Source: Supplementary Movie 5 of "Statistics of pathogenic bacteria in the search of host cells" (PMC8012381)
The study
The authors film Salmonella Typhimurium swimming close to a glass surface, with and without human T84 colonic epithelial cells, track individual bacteria, and combine the tracks with mathematical modelling to study how bacteria search for host cells.

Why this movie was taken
It shows the bacteria in the presence of host cells. It is a single-panel phase-contrast time-lapse (40x), focused on the coverslip at the bottom of the chamber, in culture medium at 37 °C. There is no fluorescent marker. The bright areas are T84 cells; the small dark objects are bacteria, and the population includes motile and non-motile ones. The strain is probably wild-type SL1344, but the movie's description says only Salmonella Typhimurium. The coloured lines and circle appear to be tracking overlays on selected bacteria; their colours are not explained. The paper gives 35 frames per second and about 0.32 µm per pixel (field about 224 x 167 µm). No clock or scale bar is visible in the first and last frames; many frames are repeats, so playback time may not be real time.

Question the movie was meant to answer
How do individual bacteria move near the surface when host cells are present, and how does their movement relate to the positions of these cells?

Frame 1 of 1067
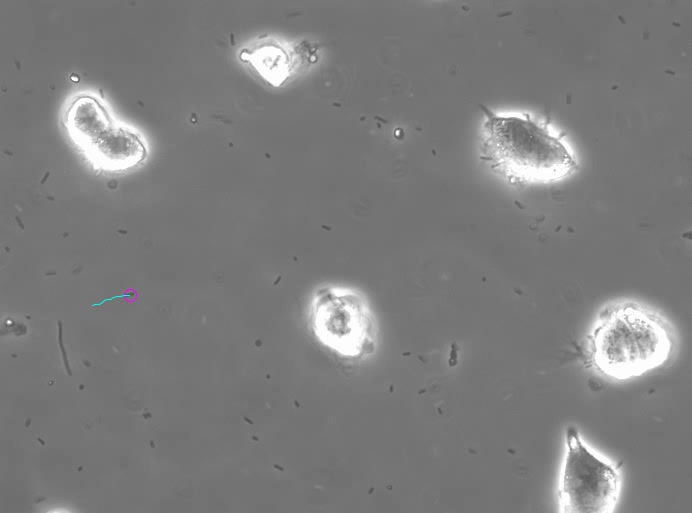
Salmonella is searching here for epithelial cells scattered sparsely on glass. Each motile bacterium is a short rod driven by a bundle of rotating flagella. In earlier work, hydrodynamic forces hold such swimmers close to a surface and counter-rotation of body and flagella bends their paths into arcs, so the search becomes nearly two-dimensional. A swimmer that meets a host cell may be deflected, follow its edge or dock, with adhesins and the type III secretion system then securing attachment and invasion. The experiment asks how near-surface paths and halts relate to host positions.

The T84 cells are isolated or paired rather than joined in an epithelium. Several are rounded and thick, hence their bright phase halos, while others are more spread or tapered. Rod-like projections fringe the upper-right cell and could be docked bacteria or the cell's own protrusions. Many rods lie on open glass, but one frame cannot separate swimmers from stuck or non-motile bacteria. One unusually long filament, near 18 µm, is probably a bacterium that grew without dividing. The circled bacterium has apparently swum about 12 µm along a gently wavy path over open glass, heading roughly toward the central T84 cell without yet touching it.

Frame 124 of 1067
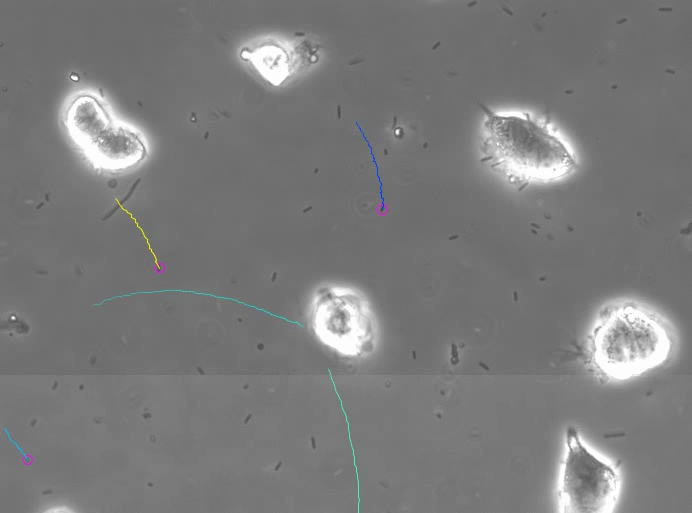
Several bacteria are swimming actively here, and the longer tracks bend to the right, as expected if flagella and counter-rotating body are dragged by the nearby glass. Their different headings and speeds argue against a common flow carrying them.

The first tracked bacterium kept a steady pace, about 1 µm per displayed frame, and arced to the flank of the central T84 cell. Its track stops there, but the rod stays visible as it slides down the cell's lower-left edge, clears it about 14 frames later and is tracked again, leaving at nearly the same pace. The host therefore redirected it without holding it. This could be simple collision and edge-following, with no sensing of the host required.

An untracked rod behaves differently: by about frame 95 it reaches the same cell's lower-right edge and stays there, turning on the spot. A small body also skims past that side. Another swimmer, between the upper cells, covers only about a third as much ground per frame, so propulsion varies among individuals. The long filament is motile too: it moves lengthwise some 50 µm, curving to just below the paired T84 cells, so it evidently retains working flagella.

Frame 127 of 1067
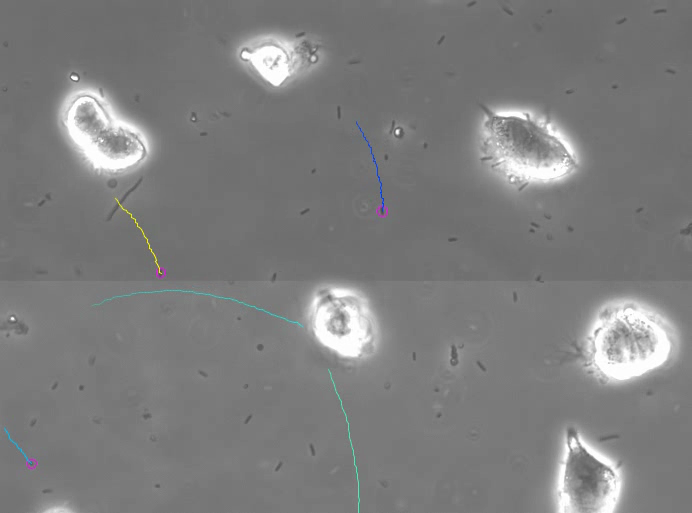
Salmonella keeps searching through this very short interval, and no tracked bacterium meets a host. Three swimmers lengthen their paths: the two at lower left and below the paired T84 cells advance roughly 1.5 to 2 µm, and the one between the upper cells about 1 µm. This again suggests unequal propulsion, whether from weaker flagellar bundles or stronger drag near the glass. The swimmer below the paired cells leaves a finely zigzag path, perhaps because its body wobbles as the flagella rotate, though tracking error could do the same.

Many untracked rods barely shift or only turn slightly, consistent with Brownian motion of non-motile bacteria. The long filament moves only about 1 µm, so its earlier travel has slowed at least briefly. The T84 cells and the rods fringing the upper-right cell stay in place; the advancing brightness boundary is an imaging effect, not a host response.

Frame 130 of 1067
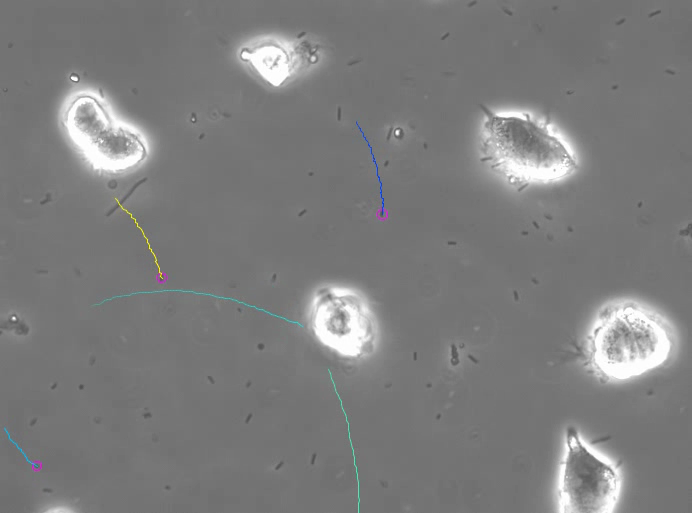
Salmonella continues its near-surface search, with all three tracked swimmers still over open glass. Those at lower left and below the paired T84 cells advance just under 2 µm and the one between the upper cells about 1 µm, so their difference in pace persists. The lower-left swimmer's path now bends slightly to its left, so the earlier rule that each bends right needs loosening. Body wobble, a changing height above the glass or tracking error could offset wall-induced turning.

An untracked rod beside the tapered lower-right T84 cell shifts about 2.5 µm, roughly lengthwise, bringing its end close to the cell's tip. This is probably swimming rather than diffusion, but attachment cannot be judged yet. A few other rods move about 3 µm in different directions, arguing against drift.

The long filament swings a few degrees with little forward progress, perhaps because its flagella are poorly coordinated or it is partly caught. The T84 cells show no response.

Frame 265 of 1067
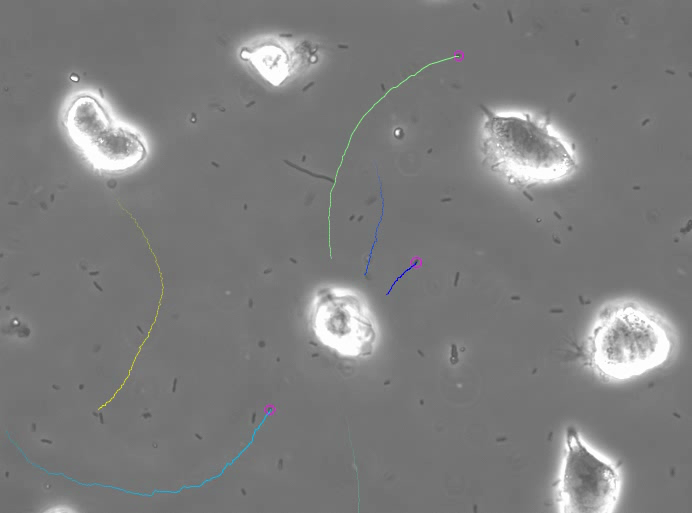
Salmonella now meets the central T84 cell repeatedly, with outcomes from brief passage to prolonged contact. The slow swimmer between the upper cells bends right at about 0.3 µm per frame. After its track stops it remains visible, reaching the cell's upper edge and fading into the halo by about frame 219. The rod held at the lower-right edge is a different bacterium, seen at the same time. It slides up the right flank from about frame 185 and is tracked leaving from frame 225, so roughly 90 frames of contact ended in release. A longer rod then swims in at about frame 245 and lies across that flank.

The faster newcomer, near 1 µm per frame, also comes from this host. A small body enters the lower-right edge at about frame 149, can be glimpsed crossing the cell's outline and emerges at the top by about 177, probably the same swimmer, before arcing right toward the upper-right cell. In other work, Salmonella likewise stops transiently at rounded cells and swims on, without needing the type III system or chemotaxis (PMC3406100).

The lower-left swimmer makes a sustained left arc of roughly 100°, so wobble or tracking error no longer explains it. The swimmer from below the paired cells meets another rod over open glass, turns right and blurs out of focus. The filament travels about 60 µm, bending right.

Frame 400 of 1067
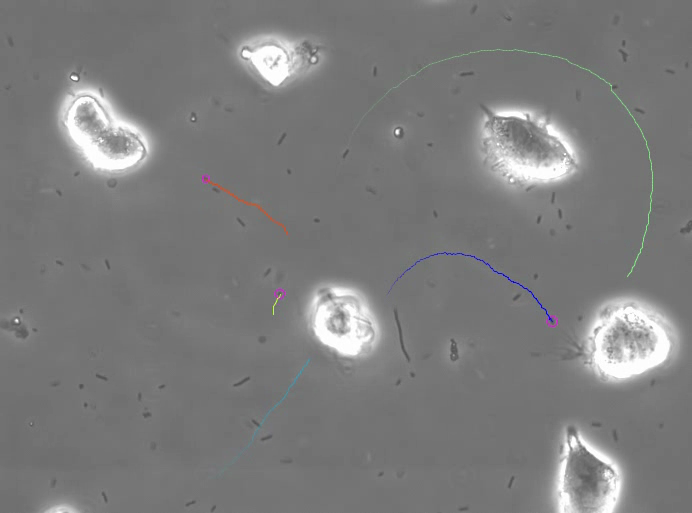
Salmonella's curved near-surface swimming keeps carrying bacteria past or up to hosts. The fast swimmer holds about 1 µm per frame through a right-hand arc of roughly 200°, looping around the upper-right T84 cell without touching it. Wall-induced turning alone could produce this loop. Its track then ends, but the bacterium stays visible, skims the rounded right-hand cell's upper-left halo and is moving on past it by frame 400, so that host did not hold it.

The left-turning swimmer straightens and reaches the lower-left edge of the central cell by about frame 299. It then creeps up the cell's left rim in view, emerges at the top left by about 329 at nearly its earlier pace, and becomes the track heading toward the paired T84 cells. Edge-following has thus redirected it from one host toward another without any sign of sensing. The other new track, left of the central cell, belongs to a bacterium arriving from open glass and bending right.

The slow swimmer released by the central cell bends right, straightens and nears the right-hand cell's projections, while the longer rod stays across the central cell's right flank. The filament travels another 60 µm, bending right and passing that cell without stopping. The T84 cells show no visible response.

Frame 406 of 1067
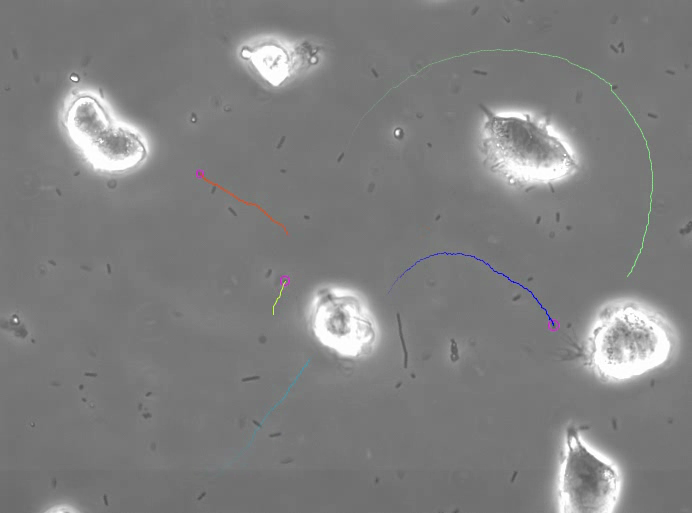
Salmonella's search continues beside the right-hand T84 cell, where two swimmers now converge. The slow swimmer released by the central cell gains about 1.5 µm and keeps bending right, which brings it within a few micrometres of the host's fan of projections. The fast swimmer that looped around the upper-right cell, now untracked, comes the other way. It has left the host's halo and is passing over the tips of the fan toward the slow one without slowing, so touching this fringe does not guarantee capture. If the projections belong to the host, they could still enlarge the target a near-surface swimmer can bump into.

To the left of the central cell, a second tracked swimmer advances about 4.5 µm past the host, while the third moves about 2.5 µm toward the paired cells, still roughly 16 µm away. Their unequal steps again fit differences in propulsion or drag.

Most of the tracked motion appears in one abrupt step that all three share, so it is probably a playback stutter, not a burst of swimming. The filament glides roughly 1.5 µm lengthwise beside the central cell and changes its curvature slightly, perhaps flexing. The T84 cells show no response.

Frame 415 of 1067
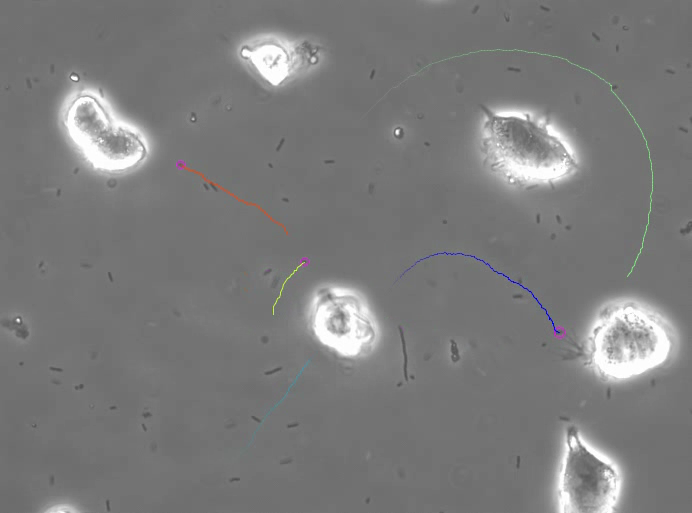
Two Salmonella swimmers cross beside the right-hand T84 cell, and only the slower one is left at its projections. At about frames 409 to 411 the untracked fast bacterium passes almost through the slow swimmer's position, then carries on over open glass at about 1 µm per frame, away from the host. The slow swimmer gains only about 3 µm, near its earlier pace, and its path kinks slightly left toward the cell just as they cross. A passing swimmer's flow or a bump could turn it, though body wobble or a brief tracking pull could too. Its circle now overlaps the tips of the fan, yet it is still advancing, so adhesion is not shown.

The swimmer left of the central cell covers about 9 µm and veers right, curving past that cell's upper left at roughly 10 µm from its edge. Wall-induced turning is enough to explain this arc, without attraction to the host. The third swimmer moves about 7 µm nearly straight toward the paired cells, now about 10–12 µm away.

The filament glides some 4 µm lengthwise beside the central cell, so its propulsion continues. The longer rod still lies across that cell's right flank, and the T84 cells show no visible response.

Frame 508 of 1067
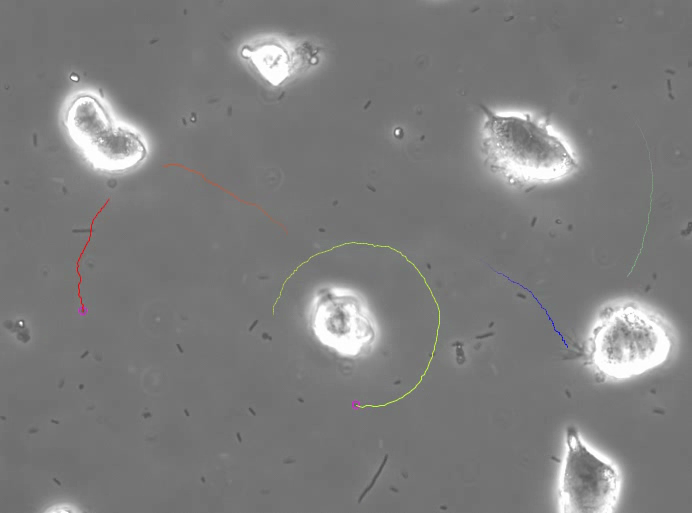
Salmonella at the right-hand T84 cell is captured here, but only for a time. The slow swimmer's track ends among the projections at about frame 431, yet a dark rod stays there, shifting and turning slightly, until about frame 489. It then swims out below them at a few tenths of a micrometre per frame, so the hold of nearly 60 frames was reversible. Mechanical trapping among the projections or weak adhesion could explain it; commitment to invasion is not shown. Likewise, the longer rod lying across the central cell's right flank since about frame 250 leaves that spot at about frame 420.

The swimmer left of the central cell keeps about 1.1 µm per frame, turning steadily right through most of a circle roughly 27 µm in radius, some 12–20 µm from the cell's edge. Such even curvature fits wall-induced turning, which can keep a bacterium near a host without contact.

The bacterium approaching the paired cells bends left into their halo and comes back into view beneath them about 12 frames later, before being tracked away at a similar pace. It therefore skirted the pair without docking. The filament swims on about 42 µm, curving right.

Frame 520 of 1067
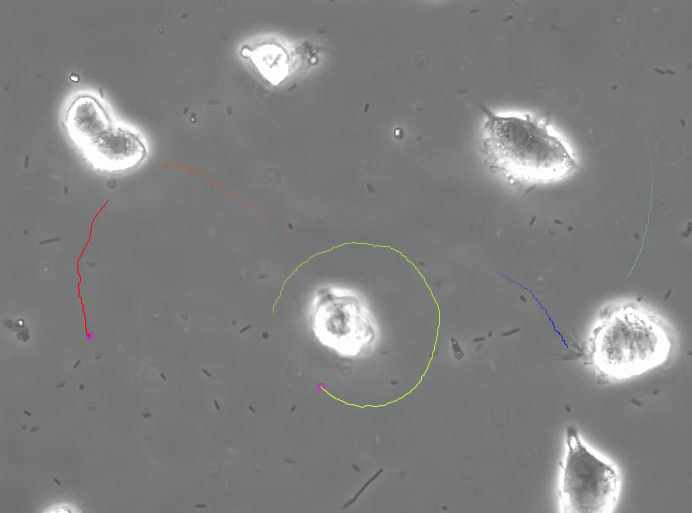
Wall-guided circling continues to hold a Salmonella swimmer close to the central T84 cell without contact. It covers about 12 µm at its earlier pace of 1 µm per frame and still turns right, but its newest stretch falls slightly inside the earlier circle, bringing it to roughly 12 µm from the host's edge. Small shifts in height above the glass, and so in drag, could tighten such an orbit, as could the host's disturbance of the flow; neither can be separated here. The swimmer beneath the paired cells keeps leaving at about 0.7 µm per frame, bending left.

Untracked bacteria are active too. Between the central and right-hand cells, one rod leaves the side of a small clump and moves about 6 µm, so that contact was not lasting adhesion. A longer rod ahead of it swims about 8 µm toward the right-hand cell, while another beneath the paired cells moves about 11 µm the opposite way, again arguing against flow. The filament advances some 4–5 µm, turning right. The T84 cells show no response.

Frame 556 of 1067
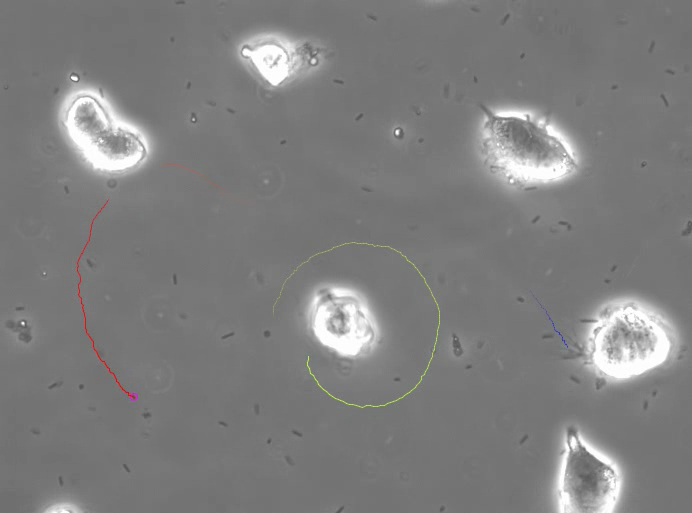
The circling Salmonella now meets the central T84 cell. It turns more tightly inward, and after its track stops about 5 µm short it remains visible as a small dark body that reaches the cell's lower-left rim at about frame 537. Faint traces then run up the left rim to the upper-left edge by about 551, at nearly its earlier 1 µm per frame, and fade. It probably skirted the edge without docking, then swam out of focus. Stronger wall drag or hydrodynamic interaction with the host could have tightened the turn. It had swum about 140 µm, mostly around this host, before touching it, so circling can postpone contact even at close range.

The swimmer leaving the paired cells covers about 24 µm at its earlier pace, still bending left. An untracked rod between the paired and central cells swims some 30 µm and bends right, so both turning directions coexist in this population. The bacterium released from the right-hand cell's projections does not return to them in this interval, but two other rods glide toward that cell from open glass. The filament swims almost out of view. The T84 cells show no response.

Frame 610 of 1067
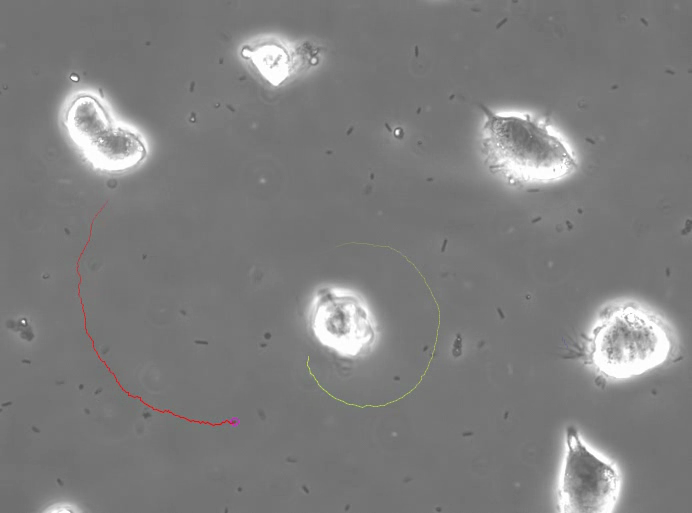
Two untracked Salmonella come to rest against hosts in this interval, while the tracked swimmer crosses open glass. At the right-hand T84 cell, a rod glides in from the left through the upper part of the fan. It stops against the base at about frame 575 and remains there with only small turns. At the central cell, a small bacterium settles onto the right rim at about the same time and stays, shifting very slowly. Both are candidates for binding, but trapping against the cell's flank would look alike here. A longer rod also runs into the right-hand cell's halo and is lost.

The swimmer that left the paired T84 cells covers about 34 µm at a steady 0.6–0.7 µm per frame. It keeps bending left until its heading swings from away from the pair to roughly across the field, which shortens its distance to the central cell from about 60 to 35 µm. A persistent curve is enough to bring it closer, so attraction is not needed.

Other rods differ in motility. One swims at about 1 µm per frame past the paired cells' side, and another, left of the central cell, creeps some 8 µm lengthwise, while nearby rods only turn in place. The T84 cells show no response.

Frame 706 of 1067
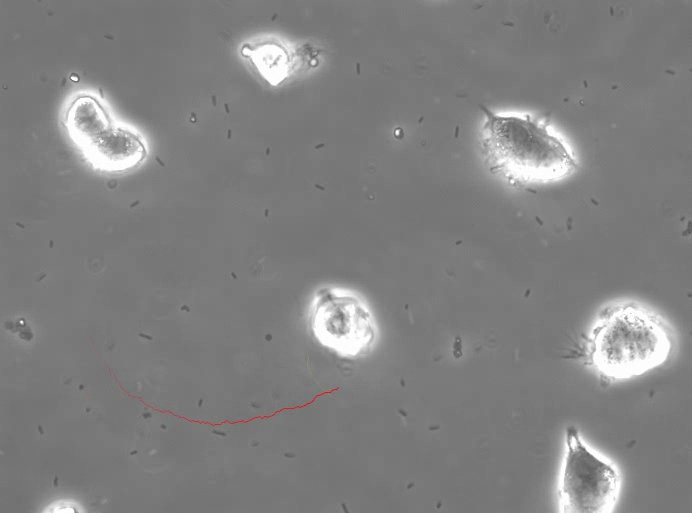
Persistent left-hand curvature brings the tracked Salmonella to the central T84 cell, which it skirts without docking. The swimmer covers about 35 µm at 0.7 µm per frame. After its track stops near frame 659, roughly 10 µm short of the cell, the small body stays visible. It continues the left bend, brushes the lower-right rim at about 681 and leaves up the right side by about 690, at nearly the same pace. Its turning direction and the host's edge are enough to explain this pass, and opposite turning has brought other bacteria to the same cell.

The small bacterium already resting on that cell's right rim stays, turning and creeping only a few micrometres upward along the edge, so contact here can last far longer than a pass. The rod at the base of the right-hand cell's fan stays too. At the paired cells, a rod enters the upper edge at about frame 672 and another, perhaps the same one, emerges from the lower right at about 701.

Left of the central cell, the slow rod seen creeping earlier continues lengthwise for about 18 µm, which suggests weak propulsion rather than diffusion. Another rod briefly abuts a stationary round body and is then gone. The T84 cells show no response.

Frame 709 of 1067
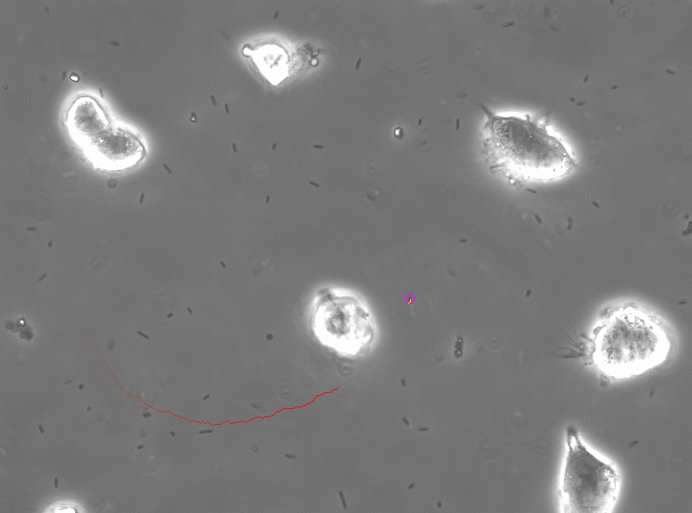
Salmonella's left-turning swimmer is picked up again as a new track about 11 µm from the central T84 cell. It was in view between the two tracks, brushing the host's lower-right edge and swimming off its right side, so this is a departure after a pass, not a newly arrived bacterium. It advances roughly 2.5–3 µm, at first obliquely and then more directly along the cell's flank toward the upper hosts. The new stretch is too short to show whether its left turning persists.

A rod that has just cleared the lower-right edge of the paired T84 cells also swims outward, so departures from two hosts overlap. Among other untracked bacteria, one rod below the old curved track moves about 4.5 µm lengthwise, consistent with flagellar swimming. Others, below the upper-right cell, swing through large angles or tip nearly end-on with little travel; this fits Brownian rotation of unattached rods, though weak flagellar activity could add to it. The T84 cells show no response.

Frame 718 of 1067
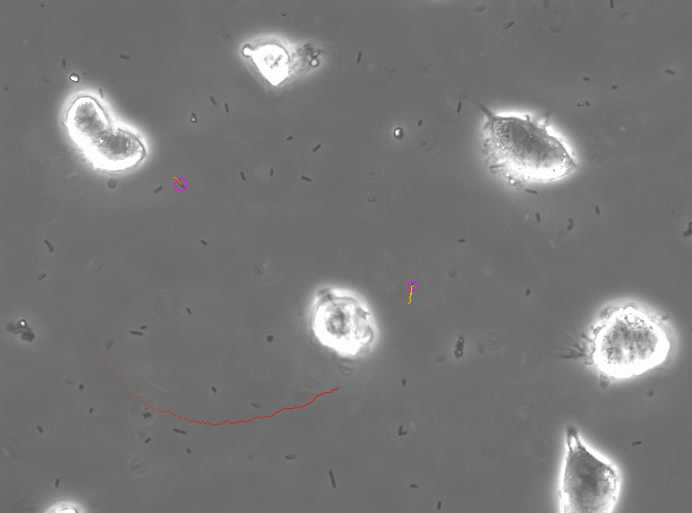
Salmonella's search now includes two tracked swimmers, both carried away from hosts by their own propulsion. The bacterium beside the central T84 cell covers about 4 µm, near 0.5 µm per frame, and passes up that cell's flank without turning in. Its finely wavy path veers only slightly right, too little to overturn its earlier left turning.

The second track begins about 10 µm from the paired T84 cells and heads away toward open glass at a similar pace. It marks the rod that emerged from the pair's lower-right edge shortly before. That bacterium has therefore just left a host, although how long it had been there, and whether it was attached, cannot be told because the halo hid it.

The long untracked rod near the lower edge swims another 7 µm lengthwise, in a different direction, again favouring flagellar propulsion over flow. Rods below the upper-right cell mostly reorient with little travel, so motile and apparently non-motile bacteria still share the surface. The T84 cells show no response.

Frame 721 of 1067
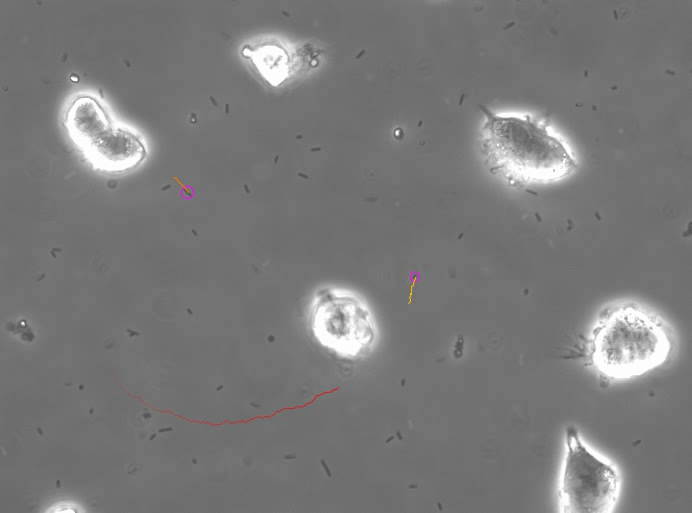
Salmonella swimmers keep leaving their nearest hosts under their own power. Both tracked bacteria cover about 3.3 µm: one continues past the central T84 cell and the other heads straight out from the pair, now some 17 µm away. Because both advance about twice as far per frame as before, uneven playback is a likelier cause than a shared burst of flagellar thrust. Their paths remain too straight and short to show wall-induced turning.

Below the central cell, two short rods joined in a V straighten into a line, then lie as two separate rods about 3 µm apart. This is probably a doublet parting, either newly divided sisters or two bacteria in chance contact, so touching did not hold them together.

Between the paired and upper-right cells, two neighbouring rods shift 4–5 µm in opposite directions, again arguing against flow. The T84 cells show no response.

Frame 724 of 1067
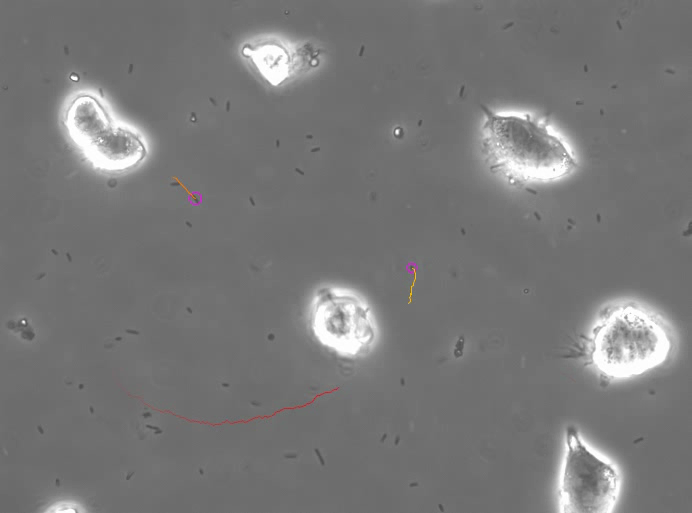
Salmonella's search stays unsettled near the surface, with both tracked swimmers still leaving their nearest hosts. Each advances roughly 3 µm. The one from the paired T84 cells runs straight, while the one that passed the central cell bends left late in the interval. It had been veering slightly right, so its turning sense is not fixed over this short path. Body wobble, a changing height above the glass or a brief loosening of the flagellar bundle could redirect it. The bend also brings its heading across the top of the central cell, still well clear of it, so host sensing need not be involved.

Contacts between bacteria are brief. Below the paired cells, two rods touching in a V separate to about 4–5 µm apart, and a second pair nearby parts too, whereas two rods at lower left come together. Such traffic fits chance encounters better than firm aggregation, though newly divided sisters remain possible. The long rod near the lower edge swims about 4 µm lengthwise. The T84 cells show no response.

